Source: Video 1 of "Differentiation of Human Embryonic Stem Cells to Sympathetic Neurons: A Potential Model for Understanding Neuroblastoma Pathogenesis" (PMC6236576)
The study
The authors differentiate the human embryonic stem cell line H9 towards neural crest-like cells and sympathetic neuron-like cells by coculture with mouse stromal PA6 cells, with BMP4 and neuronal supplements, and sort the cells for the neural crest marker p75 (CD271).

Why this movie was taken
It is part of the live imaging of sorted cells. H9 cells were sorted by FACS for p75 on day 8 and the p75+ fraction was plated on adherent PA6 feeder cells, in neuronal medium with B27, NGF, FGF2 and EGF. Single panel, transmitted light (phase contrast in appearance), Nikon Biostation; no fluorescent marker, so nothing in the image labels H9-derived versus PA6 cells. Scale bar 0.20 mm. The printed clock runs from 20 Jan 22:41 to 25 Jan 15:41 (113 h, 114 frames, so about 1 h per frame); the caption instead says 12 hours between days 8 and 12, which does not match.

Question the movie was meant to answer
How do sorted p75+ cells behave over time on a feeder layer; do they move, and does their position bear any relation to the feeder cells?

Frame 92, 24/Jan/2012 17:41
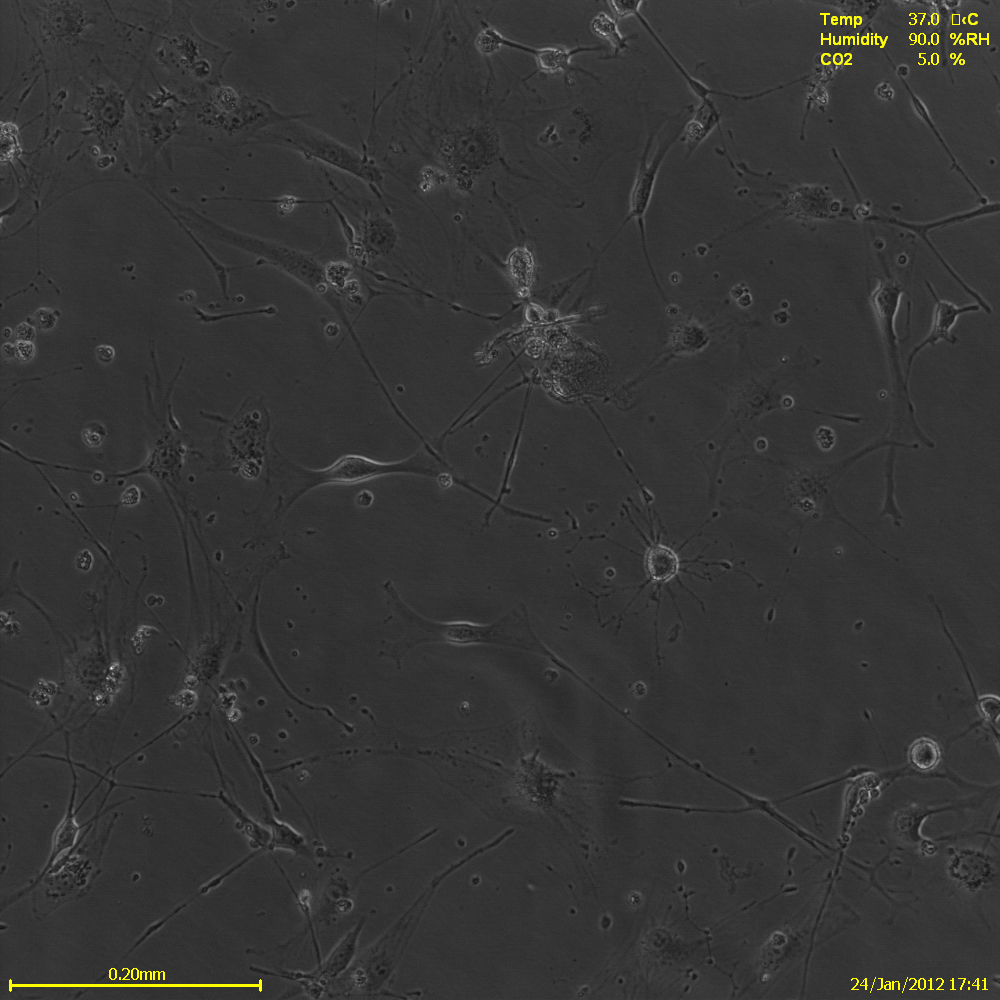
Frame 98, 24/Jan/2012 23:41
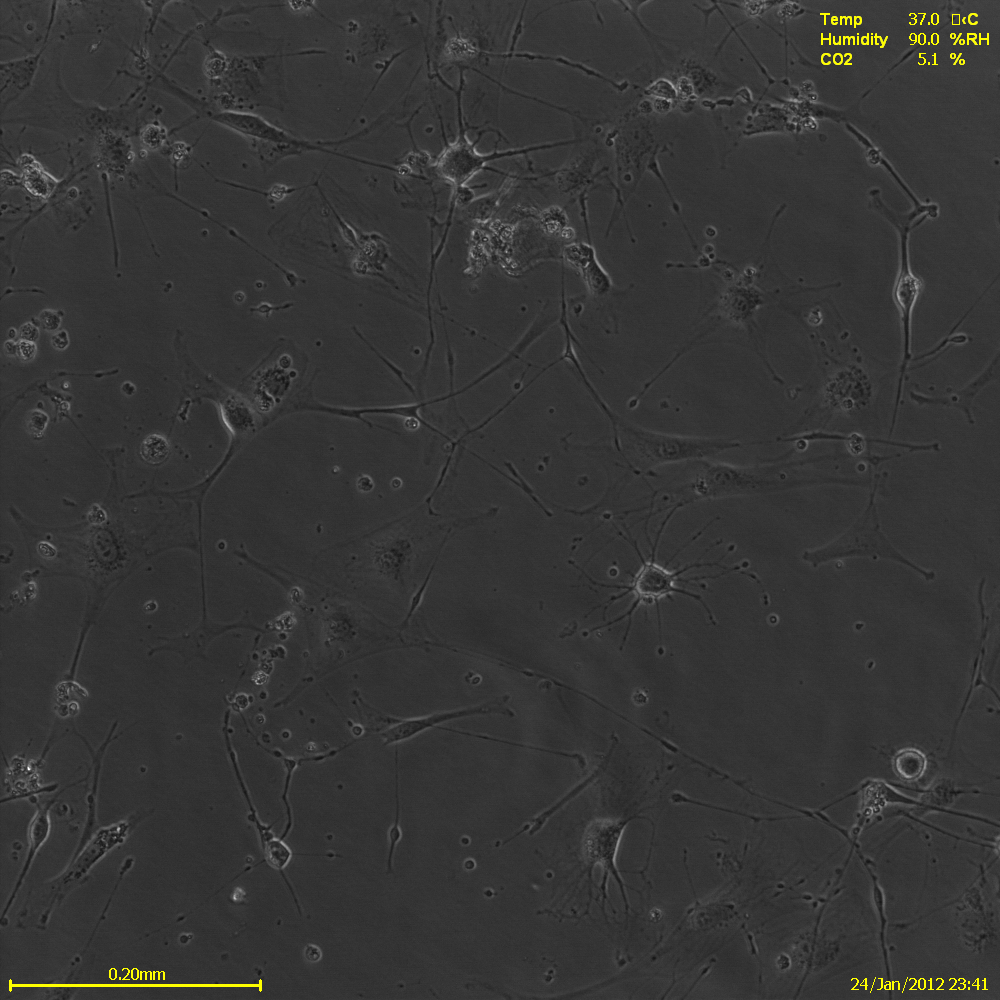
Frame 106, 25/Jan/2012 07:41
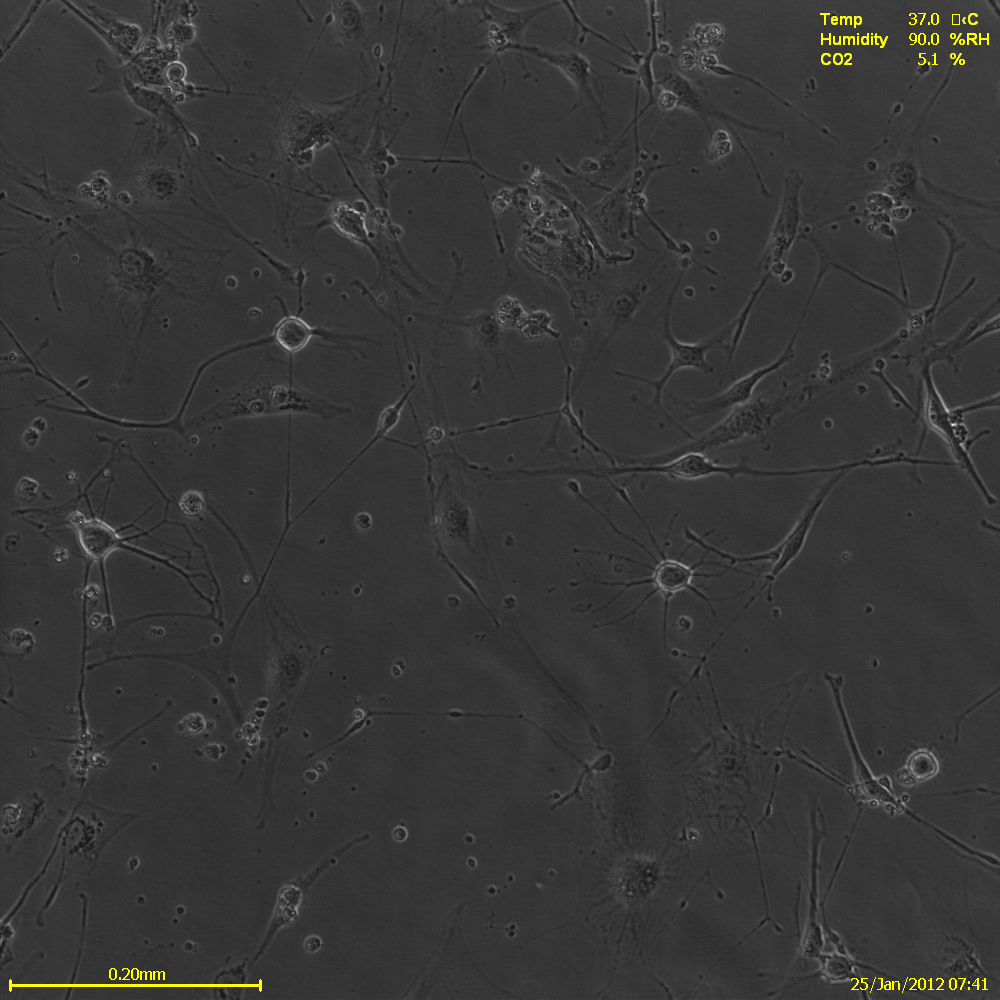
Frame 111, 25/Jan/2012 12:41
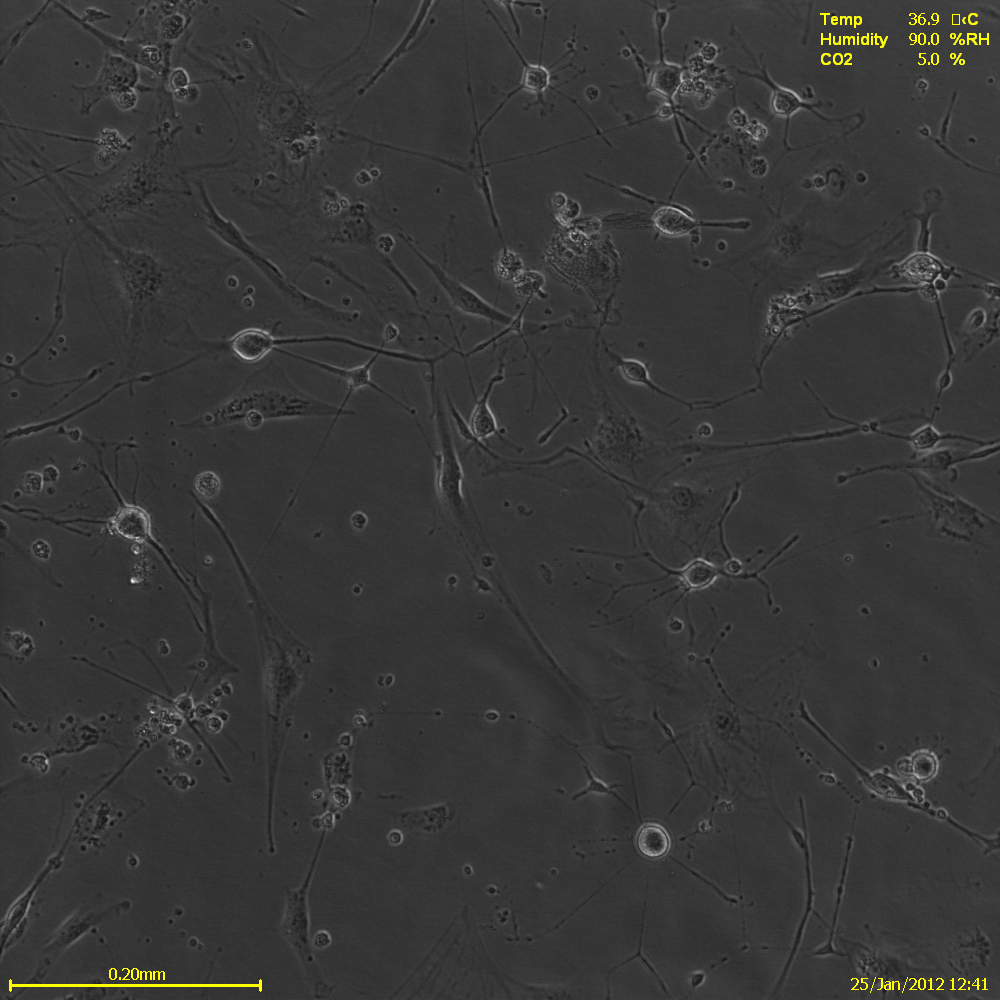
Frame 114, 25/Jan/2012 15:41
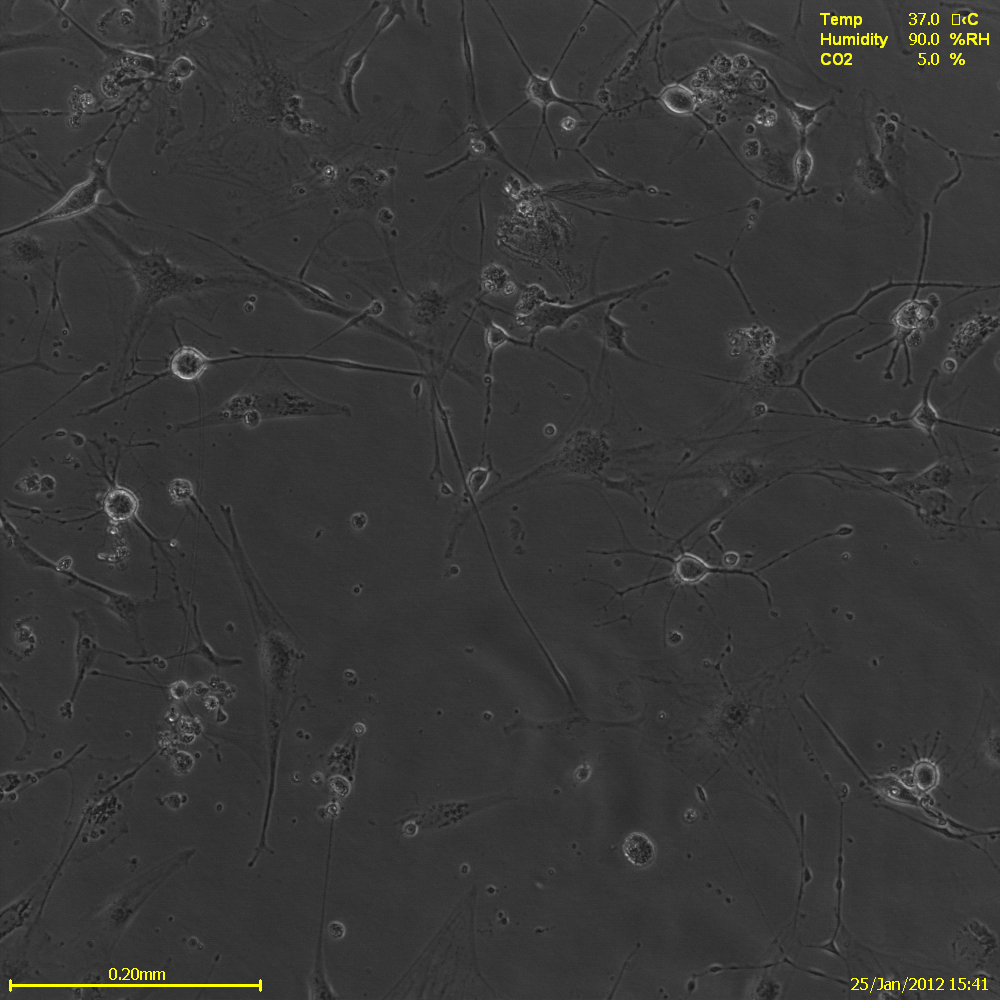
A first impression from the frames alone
One cell appears to alternate repeatedly between flat, star and sphere, like a slow contractile oscillator. If tracking is right, the frames show a star at 24 Jan 18:41, flat at 20:41, multipolar from 22:41, a spiky sphere by 03:41, flat by 07:41, then another rounding and re-spreading by 12:41 that takes about 3 h. No division is seen. Feedback between Rho-driven contraction and adhesion is known to give contractile pulses in other cells, usually much faster than this. Repeated whole-cell rounding over hours is unusual and makes shape useless for calling neurons. That it is a true oscillation, rather than repeated responses to tugging by neighbours, is my inference.

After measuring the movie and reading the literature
One flat cell repeatedly balls up and re-spreads
One flat, unlabelled cell in a stem cell coculture collapsed to a star or ball and spread out again three times in about 18 hours with no division seen, but at irregular times, and of four other cells seen to ball up only one re-spread (once) before the movie ended.

What cannot be tested comes first. The movie has no label and one frame per hour, so cell identity, contractility and any trigger shorter than an hour are out of reach, and two intervals between collapses cannot show or exclude a rhythm.

What is seen is clear. One cell, followed from frame 84 to 114, goes from flat to a star at 93, flat at 95-96, star and then sphere at 97-104, flat at 107, spiky sphere at 108-109, and flat again from 111. A halo measure is 0.165-0.281 in the three episodes and close to zero between them, against a random-position 99th percentile of 0.119. Hourly steps of at most 31 um and half-collapsed intermediates make a swap of cells very unlikely. No division is seen. Stage and incubator are steady. The observation is confirmed.

The oscillator is not. Intervals are 4 and 11 h, durations 1, 8 and 2 h. Of four other cells I saw collapse, one re-spreads once, two stay round and one shrinks and probably dies. Repeated cycling is thus 1 of 5 cells, chosen by eye.

Two possible causes were tested as far as the movie allows. If neighbours dragged the cell into collapse, its steps should grow beforehand; they were 6.7, 4.6 and 6.3 um in the hour before onset, against a median of 12.8. Against this, the cell shifts 26.5 um at the first onset, towards a debris clump, and a strand joins the target to cell 2 just before that one rounds, so pulling remains open. I also asked whether smooth round openings in the lamella, striking in cell A at 85 and cell D at 105, begin the collapse. They precede 2 of 7 collapses and none of the target's three; two other openings led to no balling up. The likeness to endothelial dewetting (PMC5490010) is a lead only. Four of the seven onsets fall in frames 106-108, so a shared influence late in the movie is not fully excluded.

The best explanation is irregular, reversible interphase collapse of thinly spread cells. The paper's passages on this experiment and Figure 7 report survival, tracking and velocity, not shape cycles. The nearest work opened, PMC10848534, describes reversible flat-to-sphere change in stromal cells in neural medium and cites repeated switching. What is left is a timed example in one cell, and a caution: in this coculture at least some star and sphere-with-strands shapes are passing states of flat cells, so shape alone should not be used to call neurons.

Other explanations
1. Autonomous periodic oscillator. For: three collapses with recovery. Against: intervals 4 and 11 h, durations 1, 8 and 2 h; 0 of 4 other cells cycle repeatedly. About 0.07.
2. Pulling or contact by neighbours as main cause. For: a strand joins the target to cell 2 at frame 104, just before cell 2 rounds; debris clump close at 93 and 97; 26.5 um shift at 93. Against: no leading drag before the 3 target onsets; cell A collapses symmetrically without an obvious partner. The test is blind to pulls shorter than 1 h. About 0.2.
3. Different cells in turn, or stage/focus artefact. Against: hourly continuity, half-collapsed intermediates, stable neighbours. About 0.03.
4. Mitotic arrest or slippage. For: one 8 h sphere. Against: three episodes in 18 h, no daughters. No DNA label. About 0.02.
5. Dying cells. For: cell B shrinks and loses strands (1 of 5). Against: the target is well spread at 114. About 0.02 for the target; general stress is compatible with the best explanation.
6. Reversible fate switch as claimed for marrow stromal cells. Same shapes; untestable without markers. About 0.05.
7. Field-wide trigger. For: target and cell B both collapse at 107-108 (2 of 7 collapses), local peak in frame difference 5.81. Against: the other five onsets fall at 86, 93, 97, 106, 106 and flat neighbours stay flat. About 0.05, though 4 of 7 onsets do fall in 106-108.

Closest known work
Nearest: PMC10848534 (opened, passages). Human marrow stromal cells in neural induction medium go flat to spherical, then stay round, become neural-like or return to mesenchymal shape, and the authors cite their own earlier work for rapid repeated switching without division. Same: shapes, reversibility, no division. Left as new: only timing of repeated cycles in one cell in a PA6/hESC coculture. I could not search for the cited earlier paper (no searches left).
PMC8187441 (opened, passages): flat to round to neuron-like without mitosis; states the cytoplasm-retraction objection. No repeated cycling in the passages read.
PMC10165398 (opened, passages): interphase HeLa rounding with retraction fibres after enzyme treatment; re-spreading on transfer.
PMC5490010 (opened, passages): transient openings in thin endothelial cells after RhoA inhibition, about 10 um maximum radius; look-alike for the openings only, no balling up. PMC10959525 (abstract only): similar.
PMC7380942 and PMC2705188 (abstracts only): Rho-driven edge dynamics and contractility.

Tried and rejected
Openings as the usual start of collapse: rejected as a general claim (2 of 7 collapses, 0 of 3 in the target); my first draft said "often", which was too strong. Concave edges at 94 and 110 occur during recovery, so they are not evidence of opening.
Neighbour drag: tested by step size before onset; none seen in the target, blind below 1 h.
Ring-template detector: zero in frames 1-68, 1-3 per frame later, but it misses plainly visible spheres (for example cell A at 86), so it gives no rate and its early zeros do not show absence.
Bright-pixel fraction peaks locally at 108-111 but is higher at 53-58, so it is not a rounding measure.
Periodicity: not testable with two intervals. Stage drift, focus, incubator faults: checked, rejected.

